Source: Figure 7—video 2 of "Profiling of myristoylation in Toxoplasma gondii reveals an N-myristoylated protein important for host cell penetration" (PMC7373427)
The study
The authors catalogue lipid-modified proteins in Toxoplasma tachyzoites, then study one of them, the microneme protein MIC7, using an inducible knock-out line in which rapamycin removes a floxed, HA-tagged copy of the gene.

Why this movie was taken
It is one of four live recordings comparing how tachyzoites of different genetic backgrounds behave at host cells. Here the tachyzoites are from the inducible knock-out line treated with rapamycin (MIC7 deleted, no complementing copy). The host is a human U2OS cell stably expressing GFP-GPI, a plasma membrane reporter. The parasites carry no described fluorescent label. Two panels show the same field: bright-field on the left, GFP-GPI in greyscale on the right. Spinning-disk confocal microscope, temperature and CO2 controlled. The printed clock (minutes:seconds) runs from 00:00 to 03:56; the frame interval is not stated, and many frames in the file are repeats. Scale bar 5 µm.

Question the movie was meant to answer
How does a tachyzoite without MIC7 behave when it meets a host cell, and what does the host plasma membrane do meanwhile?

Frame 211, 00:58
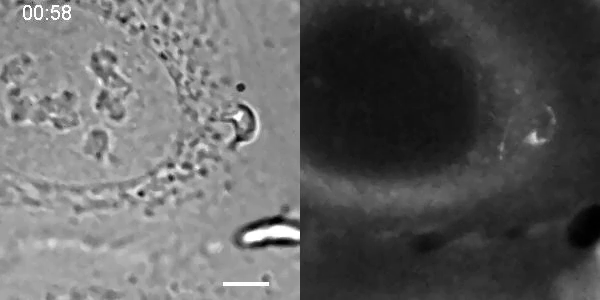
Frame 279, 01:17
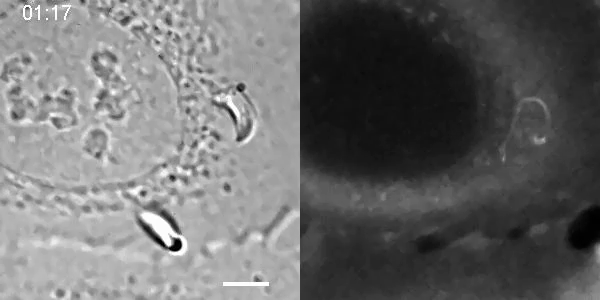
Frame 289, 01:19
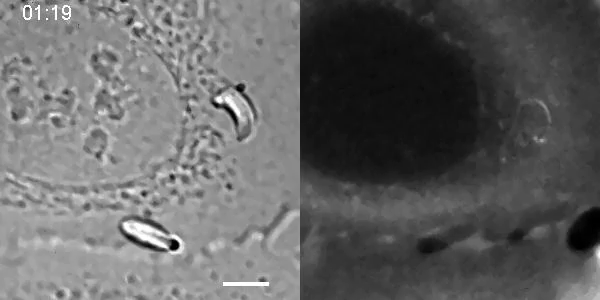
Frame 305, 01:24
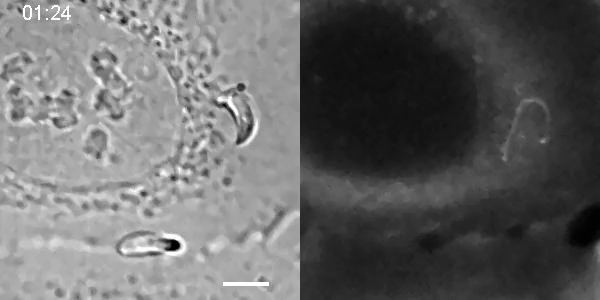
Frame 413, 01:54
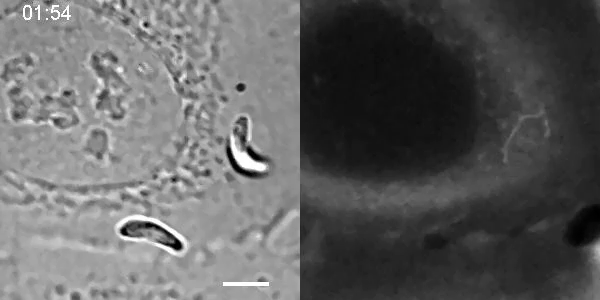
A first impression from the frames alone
Host membrane forms a loose hoop closed over the apparent rear of an apically docked parasite and open at its apex. Frames: after the tip docks, GFP-GPI lines follow the body and join over the far pole by 01:00. The nuclear-side limb stands about 2 µm off the parasite and the base stays open about 5 µm while the apical contact persists. Known: normal head-first entry makes a snug pocket that closes ahead of the apex, and host folds have been described around apically held, motor-deficient tachyzoites. Inference: this parasite glides and twirls, so a similar fold here would mean apical contact can provoke host ruffling when penetration fails even though the motor works. That would separate loss of penetration from loss of motility.

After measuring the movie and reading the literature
Host membrane fold loops over a stalled Toxoplasma
In one recording, a Toxoplasma parasite lacking MIC7 stalls with its front tip at a host cell while a thin fold of host membrane loops over its back end for about 100 seconds; the paper's caption already mentions such membrane projections, and a much briefer fold appears around a complemented parasite that then enters normally.

What cannot be decided comes first. There is one hoop, one optical plane, no host actin marker and no apical marker. Whether failed penetration, loss of MIC7, host ruffling or simple dragging makes the fold is untested.

The hoop itself is real in this one event. A tachyzoite lacking MIC7 glides in, and a GFP-GPI ring forms at its leading, presumably apical, tip. A small bright foot of host membrane appears near where its rear lay at about 16 s. By 50 s a line from the foot runs along the body. By 59 s, as the rear swings up about 4 µm, the line is a crown over the rear pole.

The loop is asymmetric. It overlies the rear pole and convex flank; on the nuclear side it is a straight chord, 1.3 µm off the body near the top and 2.5-3 µm at mid-body (body edge by eye). Its lower right limb is weak until about 92 s, so closure down to the apical patch is clear only late. The first reader's geometry is broadly right, but not the timing: the apical patch collapses at 92-98 s, whereas the crown lasts to about 158-162 s. For its last minute the hoop is not paired with apical contact. The crown follows the rear pole up and later down, while both foot puncta shift 0.7 µm or less between 40 and 138 s. A membrane fold adhering to or dragged by the stalled parasite fits best, though it remains visible as the body swings away.

The controls are mixed. In video 3 the complemented parasite has an arc over its rear and a bright apical patch before it enters, but the arc exceeds control positions in only three images, about 3 s, at a place chosen by eye. Video 1 shows only a snug pocket throughout entry. Video 4, a failure, shows no clear hoop. A rear fold is thus seen in 1 of 2 failures and 1 of 2 entries; a long-lived one in 1 of 2 failures and 0 of 2 entries. That neither supports nor excludes a link with failure.

The source paper largely has this: the caption reports host membrane projections along the tachyzoite body, and Figure 7-figure supplement 2A prints the hoop at 01:03 with an arrowhead. The text likens the block to MyoA knockouts while gliding is intact. Bichet 2016 described ruffles folding over MyoA-deficient parasites and small apical ruffles around motor-competent ones. What is left is one event in which the fold outlasts apical engagement, and one brief fold before an entry.

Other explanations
(1) Actin-driven host ruffling provoked by apical contact, as around MyoA-deficient parasites (about 40%, overlaps the preferred account). FOR: U2OS ruffles there extend along the body, fold over and withdraw; long duration only in a failed parasite here. AGAINST being failure-specific: a brief similar fold before entry in video 3. No actin test possible. (2) Focal section through a dent in the dorsal surface (about 15%). FOR: right limb follows the body. AGAINST: foot and left limb stand off the body and persist as it swings away. A z-stack is missing. (3) Partial entry pocket (about 8%). FOR: apical ring and patch. AGAINST: loose on one flank, caps the rear, no travelling constriction seen, unlike video 1. (4) Polarity misread (about 8%). AGAINST: gliding direction and ring at the leading end; no marker. (5) Compression or repeated-frame artefact (under 2%). AGAINST: crown z 5-16 across the sampled time points from 59 to 158 s.

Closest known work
PMC5101828 (Bichet 2016; opened, passages read) is nearest. SAME: host PM ruffles in HeLa and U2OS collar the apex of MyoA-deficient tachyzoites, stretch over mid-body, fold over the zoite, then withdraw; about 40% of events abort. It also reports small apical ruffles around motor-competent parasites and proposes a general early transient host response. DIFFERENT: motor lacking and F-actin imaged there; here the line glides, and the fold caps the rear and is loose on one side. LEFT AS NEW: one event in which the fold is rooted at a fixed foot and outlasts the apical patch by about 60 s, and one brief fold before an entry. PMC7373427 (source; opened) already reports projections along this parasite's body. PMC4711953 (MyoH; opened): no comparable hoop in passages read. PMC4316648 and PMC12549902: seen in search only, not opened.

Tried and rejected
Automatic outline of the parasite leaked into host granules, so its gap values were discarded. A minimal path from foot to right limb without a crown waypoint short-cut through the apical patch before about 88 s; its crown heights were discarded. A single-peak foot tracker jumped between two puncta and was replaced by separate tracking. My first reading that video 3 refutes the failure link was too strong: the arc there beats its controls in only 3 images. Searches for vacuole-sealing twist and for ruffles around RON2/AMA1/CLAMP mutants found nothing closer.

